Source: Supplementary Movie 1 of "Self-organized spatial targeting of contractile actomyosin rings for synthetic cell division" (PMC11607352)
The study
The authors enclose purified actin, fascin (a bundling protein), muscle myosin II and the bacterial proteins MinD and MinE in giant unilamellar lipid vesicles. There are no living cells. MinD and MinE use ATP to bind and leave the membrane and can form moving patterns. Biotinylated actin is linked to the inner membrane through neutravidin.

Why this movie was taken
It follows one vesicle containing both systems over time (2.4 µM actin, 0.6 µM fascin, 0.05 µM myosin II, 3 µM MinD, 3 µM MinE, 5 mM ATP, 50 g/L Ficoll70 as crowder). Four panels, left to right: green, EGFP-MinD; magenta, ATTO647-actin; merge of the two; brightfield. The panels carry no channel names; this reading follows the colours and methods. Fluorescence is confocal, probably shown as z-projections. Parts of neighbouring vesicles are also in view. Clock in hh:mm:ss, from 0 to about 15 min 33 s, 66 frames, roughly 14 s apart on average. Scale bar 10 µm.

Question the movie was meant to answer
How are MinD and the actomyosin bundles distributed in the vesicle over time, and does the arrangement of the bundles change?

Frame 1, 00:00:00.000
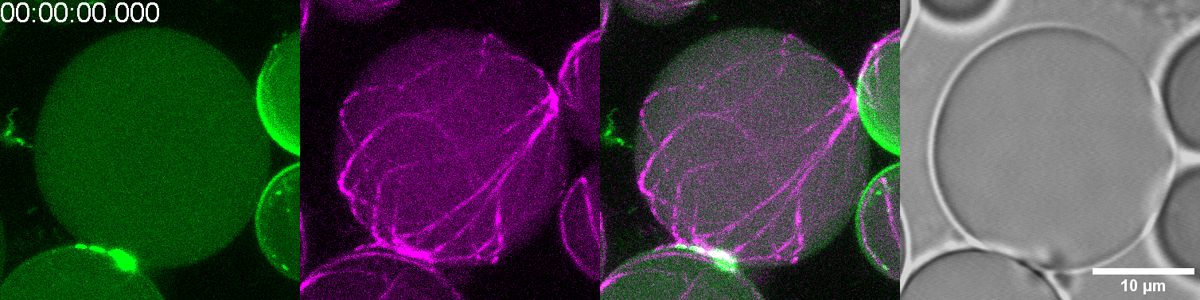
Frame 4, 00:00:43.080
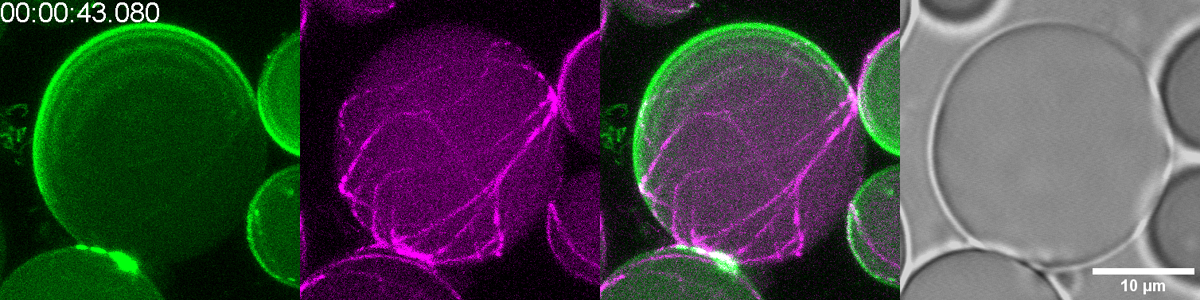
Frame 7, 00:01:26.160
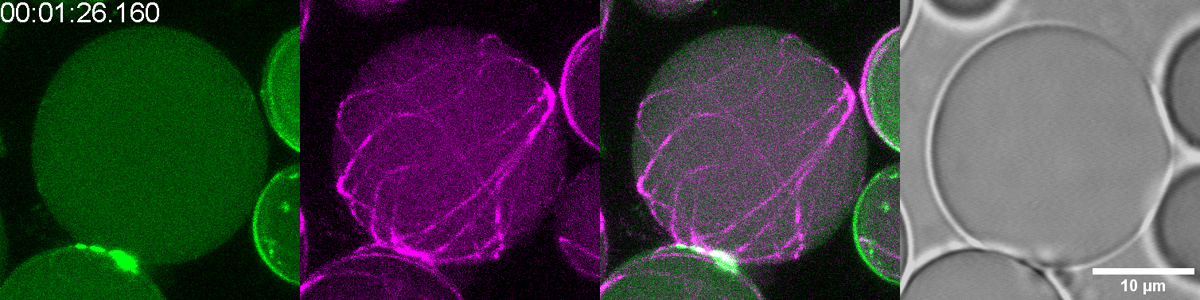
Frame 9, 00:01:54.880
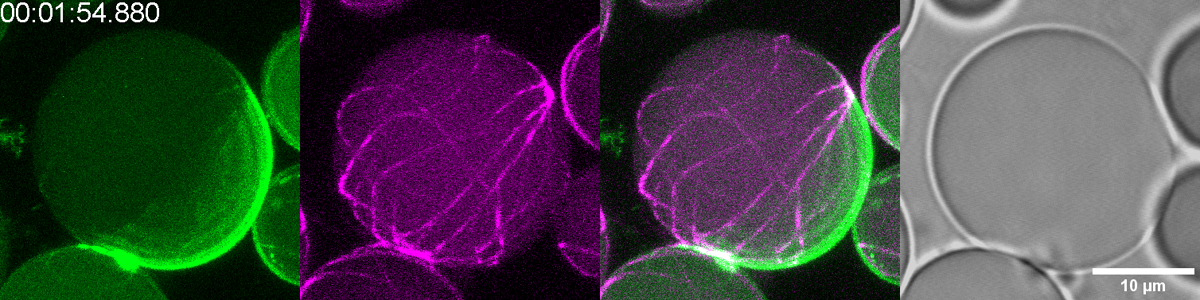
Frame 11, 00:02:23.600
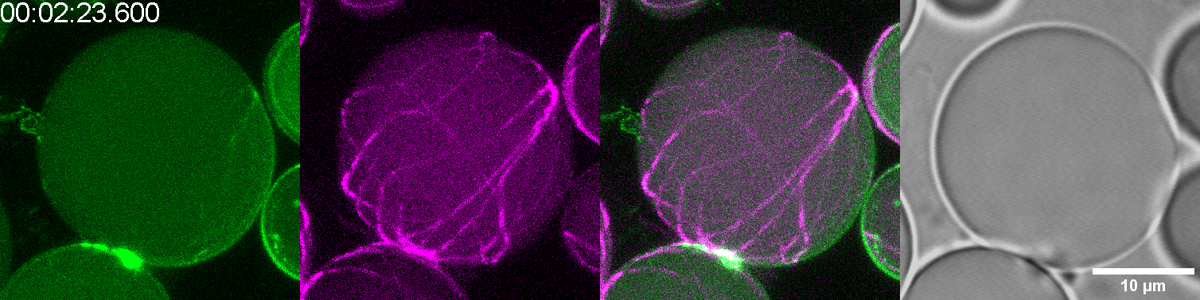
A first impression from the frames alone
Min axis stays fixed for about 5 minutes in a nearly spherical vesicle, with both caps ending near the right actin node, then turns. Seen: from 43 to 330 s the upper-left caps run between the left and right nodes, and the lower-right caps start at the right node. At 402 s the lower cap appears at the lower left, and the axis later turns back. Established: a smooth sphere offers the Min system no geometric axis. Inference: actin nodes, membrane tethers, or flattened contacts with neighbours may pin the axis, so influence could run from actin to MinD as well as from MinD to actin. The nodes could instead simply collect at the equator where time-averaged MinD is lowest.

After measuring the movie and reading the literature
MinD caps meet at an actin node
In one artificial vesicle MinD patches flip between the same two sides for five minutes, jump once to a patch outlined by actin bundles and then return; in 6 of the 10 half-vesicle patches the actin knot at their border clearly moves away from the patch, and the paper's own figure already plots all of this.

The control that would decide this, an actin-free Min vesicle with the same contacts, is not among the movies, so what stabilises the axis is untested.

The description is largely right. Between 29 and 330 s, three upper-left and two lower-right caps keep an axis of 121-152 degrees once folded. That is five half-cycles in one vesicle. All five caps end near the right actin node, but only the three upper-left ones reach the left node; the lower-right ones stop at the bottom contact. A sector near -136 degrees stays almost uncapped. At 402 s a smaller patch, outlined by bundles, fills that sector. The next cap is tilted and the oscillation then returns to nearly its old axis: one excursion, not lasting drift.

Which way does influence run? In 6 of 10 hemispheric caps the right node is displaced 16-46 degrees, each time away from the cap; in the other four no clear net displacement is seen. The nodes were in place when the axis turned, so they did not hold it, and later upper-left caps returned to the same side after the node had ranged over 70 degrees.

The evidence is not one-sided. Before all four lower-right caps the node was already drifting the way it was later pushed, perhaps relaxing from the previous cap. Cap contours lie on bundles in the same frame in 7 of 8 frames tested, which fits pushing. But bundles from clearly before the cap also match in 2 of 3 tests, and for the cap at f40 the earlier match is as good as the later one, which fits bundles acting as borders. At 14 s per frame, in projections, with uncorrected tests, the two cannot be separated.

MinD borders lie on rings or bundles in 4 of 4 judgeable other movies (Supplementary 2, 3, 5, 7), by eye; those vesicles are deformed, chaotic or phase-separated. Intrinsic persistence of the Min wave, or contacts, remain open causes of axis stability.

The paper already shows this. Figure 1d plots the kymographs of this same vesicle, with the displaced patch and node swings. Its text gives positional fluctuations, compartments, Min axes perpendicular to rings and bundles as diffusion barriers. Mutual stabilisation of ring and Min axis is known for FtsZ (PMC9569390). Left over is one unremarked event: a compartment-shaped patch in a nearly spherical vesicle.

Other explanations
(1) Actin influences where Min caps end. For: pre-cap bundles match in 2 of 3; UL onset edge against prior node r = 0.43-0.68 over 6 caps. Against: n = 6, threshold-dependent, contaminated by the neighbour; f8 fails. As partial influence about 45 %; as sole cause of the axis about 10 %, since the axis turned with nodes in place (1 of 1 turns) and UL caps returned to 120-134 deg after the node had ranged over about 70 deg.
(2) Intrinsic persistence of a Min standing wave, no actin needed: cannot be excluded; about 35 % as main cause of axis stability (overlaps with the best explanation).
(3) Contacts or slight non-sphericity: nodes sit at or beside contacts. Outline radius varies by several per cent, itself contact-biased. Contacts remained when the axis turned. About 15 %.
(4) Passive collection at low time-averaged MinD: f1-23 minima near +41 and -136 deg, 14-22 deg off the nodes (about 27 and -158), partly contaminated. Compatible, not shown.
(5) Rotation or centring artefact: under 5 % for the 6 large displacements (16-46 deg; centre scatter 3-5 px is about 2 deg); left and right nodes move oppositely in 3 of the 4 large UL events, the left not moving in the fourth. Small displacements may be error.

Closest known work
PMC11607352 (source, opened): same vesicle and kymograph, both directions of influence stated; no lead/lag or axis-drift measure.
PMC9569390 (nearest other paper, opened, passages): MinCDE with FtsZ in spherical vesicles; pole-to-pole mode selection perpendicular to the ring and mutual stabilisation. Same idea; differs in filament (FtsZ) and in statistics over vesicles.
PMC9177070 (opened, passages): actin-free Min waves in spherical artificial cells, with standing waves and spontaneous mode transitions; axis drift not found in the passages read.
PMC6158289 (abstract only): MinDE transports unrelated membrane proteins.
Left as new: only the unremarked single bundle-outlined patch in a nearly spherical vesicle (1 event).

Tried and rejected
Nodes leading the axis turn: only slow relaxation before f29. UL edge against prior node: thresholds disagree, contaminated, inconclusive. LR edges against prior node: 4 caps, no usable trend. Contour match for f32: no match in any frame, 55 points, uninformative. f19 and f39 as 'pre-onset' frames: dropped, since a faint cap is already present. Outline sphericity: contact-biased. Exact coincidence of nodes with MinD minima: offset 14-22 deg. Searches found nothing closer than the source and the FtsZ paper.

